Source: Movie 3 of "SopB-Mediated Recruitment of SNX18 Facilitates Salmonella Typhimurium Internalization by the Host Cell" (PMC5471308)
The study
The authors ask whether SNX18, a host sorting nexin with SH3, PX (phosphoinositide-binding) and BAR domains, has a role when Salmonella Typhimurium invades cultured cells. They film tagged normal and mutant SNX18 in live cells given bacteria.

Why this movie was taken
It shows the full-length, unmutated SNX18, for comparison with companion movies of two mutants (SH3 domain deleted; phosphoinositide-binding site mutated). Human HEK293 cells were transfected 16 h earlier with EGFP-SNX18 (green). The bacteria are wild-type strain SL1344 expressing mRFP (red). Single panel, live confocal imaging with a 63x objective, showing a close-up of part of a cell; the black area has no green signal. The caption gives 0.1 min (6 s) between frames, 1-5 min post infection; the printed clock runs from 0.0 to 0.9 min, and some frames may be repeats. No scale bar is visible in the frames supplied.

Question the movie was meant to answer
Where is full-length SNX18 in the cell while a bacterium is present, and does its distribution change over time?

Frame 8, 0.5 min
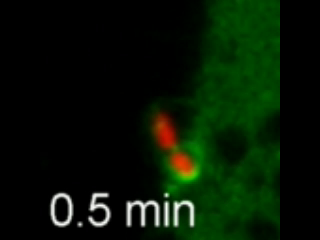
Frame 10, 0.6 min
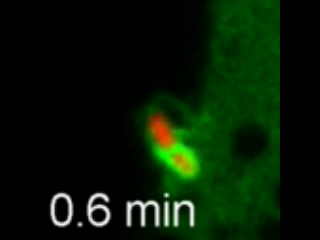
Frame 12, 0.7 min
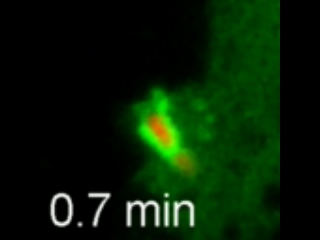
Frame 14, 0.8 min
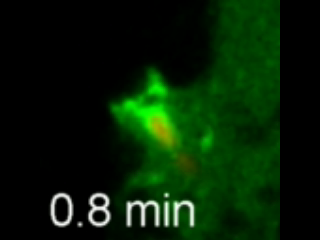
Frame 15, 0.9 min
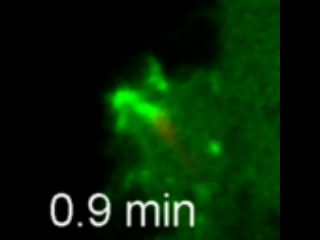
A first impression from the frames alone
SNX18 coat travels outward along the bacterium as a short-lived wave. Seen: EGFP-SNX18 forms a crescent at the inner pole (0.5 min), a sleeve on the inner segment (0.6), then mainly coats the outer segment (0.7). It next concentrates at the outer pole and projections (0.8) and lies mostly beyond the bacterium (0.9). The bacterium hardly moves, so a carried coat does not explain this. Each segment is strongly coated at only two successive time points. Inference: SNX18 binds only where membrane is newly bending or a phosphoinositide is short-lived, then leaves, so the coat would mark the wrapping front rather than the finished wrap. The background asks only whether the distribution changes, and does not mention a directional front. Main caveat: mRFP dims in the same inner-to-outer order, so part of the loss may be defocus.

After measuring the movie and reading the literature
SNX18 wraps an entering Salmonella base to tip
In one filmed entry event, a membrane-shaping host protein appears first around the cell-facing end of a Salmonella and about six seconds later around the outer end, but its apparent departure from the bacterium cannot be told apart from the bacterium sinking out of focus.

When Salmonella enters a cultured cell, host membrane rises around it and closes into a vacuole. The first reader saw SNX18 travel along one bacterium, from the end touching the cell to the free end and into the folds beyond, and proposed that it binds at the wrapping front and then leaves. Separating these needs a z-stack and a membrane marker in the same event; neither exists for this movie.

The arrival order is real in this one event. EGFP-SNX18 rises beside the inner segment at 0.5 min and beside the outer at 0.6 min, one 6 s frame later, while both are in focus. The rise from each segment's own baseline is +61 against +6 at 0.5 min. The green centroid then moves outward until 0.9 min. Bleed-through is small and distant cytosol steady.

The departure is the weak half. From 0.6 to 0.7 min the inner coat falls to 55% of its peak and the bacterium's own red signal to 56%; by 0.9 min they are at 9% and 10%. The outer segment falls to 33% and 34% of its 0.7 min values. A bacterium sinking inner end first would give that. Only the inner segment at 0.8 min shows extra loss; the outer one then shows the opposite. The movie supports an advancing coat, not a self-clearing wave.

Release does happen elsewhere, in two of two events with a reference in the same plane. In Movie 2 the coat drops to cytosol level while red keeps 60%; in Figure 3B the SNX18 ring fades while the actin ring persists. Movie 2 also coats the near side before the far side, but its two poles together, so the pole-to-pole order has not repeated. The phosphoinositide-binding mutant shows no coat in its one movie; the SH3-deleted movie is too coarsely timed.

The best explanation is cup closure: SNX18 loads onto the enclosing membrane from the cell-facing side, then leaves the sealed vacuole, with sinking exaggerating the outward loss. That SNX18 marks the moving edge, or follows a lipid there, is inference; folded membrane may brighten the late signal.

The paper largely has this. Its text gives docking site, edge of ruffles folding back, nascent vacuole, then depletion; Figure 3A draws it, and Figure 5B prints this very event to 1.3 min. I found no measured lag and no mention of the red dimming. Transient SNX9 at Chlamydia entry is a relative. What is added is a one-frame lag in one event and a caution about focus.

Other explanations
(1) Outward loss is only the single plane leaving a bacterium that sinks inner end first. For: inner EGFP 1, .55, .13, .09 against mRFP 1, .56, .29, .10; outer 1, .86, .33 against 1, .70, .34. Against: inner 0.8 min ratio 0.45; real release in Movie 2 and Fig 3B. About 55% as main cause of the apparent loss in Movie 3; under 10% for the onset order. It can hold together with the best explanation. Not testable without a z-stack.
(2) Narrow travelling band that unbinds behind the front. For: onset lag; inner 0.8 min dip. Against: proportional dimming at the other points; outer 0.8 min ratio 1.23; no pole lag in Movie 2; no sensor. About 15%.
(3) More membrane per pixel in folded ruffles rather than selective binding. For: brightest late signal is in overlapping projections. Against: R303Q does not brighten at the bacterium (1 movie, by eye). Not excluded; about 30% as contributor to the late 'beyond' signal.
(4) Bleed-through, bleaching or display. Bleed-through about 4%; distant cytosol 61-66 throughout. Saturation at 0.8-0.9 min limits late peak comparisons only. Under 5%.

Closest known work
Nearest: PMC5471308 (source, opened): same order of docking site, ruffle edge, nascent vacuole, depletion, with a diagram and this event printed in Fig 5B. Left as new: only a one-frame lag along one bacterium, and the focus caution.
PMC5955597 (opened, SNX9 passages): SNX9 transiently enriched at Chlamydia entry foci; different nexin and pathogen; no directional order in the passages read.
PMC2966440 (opened, passages): SNX18 raises macropinosome formation and associates with early macropinosomes; no Salmonella, no travelling coat in those passages.
PMC8355319 and PMC6802115 (abstract openings only): macropinosome ruffles by lattice light-sheet; F-BAR GAS7 at phagocytic cups. Neither concerns SNX18.
Piscatelli et al. 2016 (SNX9 at Salmonella entry), cited in the source, not opened.

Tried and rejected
An automatic two-cluster split of the red mask mislocated segments at 0.8-0.9 min (16 px separation instead of about 33); seeded centroids were used instead. The wide-band profile mixes segments and cytosol, so narrow flanks replaced it for loss ratios. A cytosol reading of 0 came from sampling beyond the image edge and was discarded. Bleed-through, bleaching, duplicate frames and bacterial translation do not explain the onset order. In Movie 2 ruffles did not stay bright throughout: 95th percentile beyond 233, 196, 145, 88 at 1.2-1.5 min, then 150 at 1.8 min. Literature searches found no separate paper on a pole-to-pole SNX18 wave, but cover open titles and abstracts only. Movies 1, 4, 5 and 6 were judged by eye, not measured.

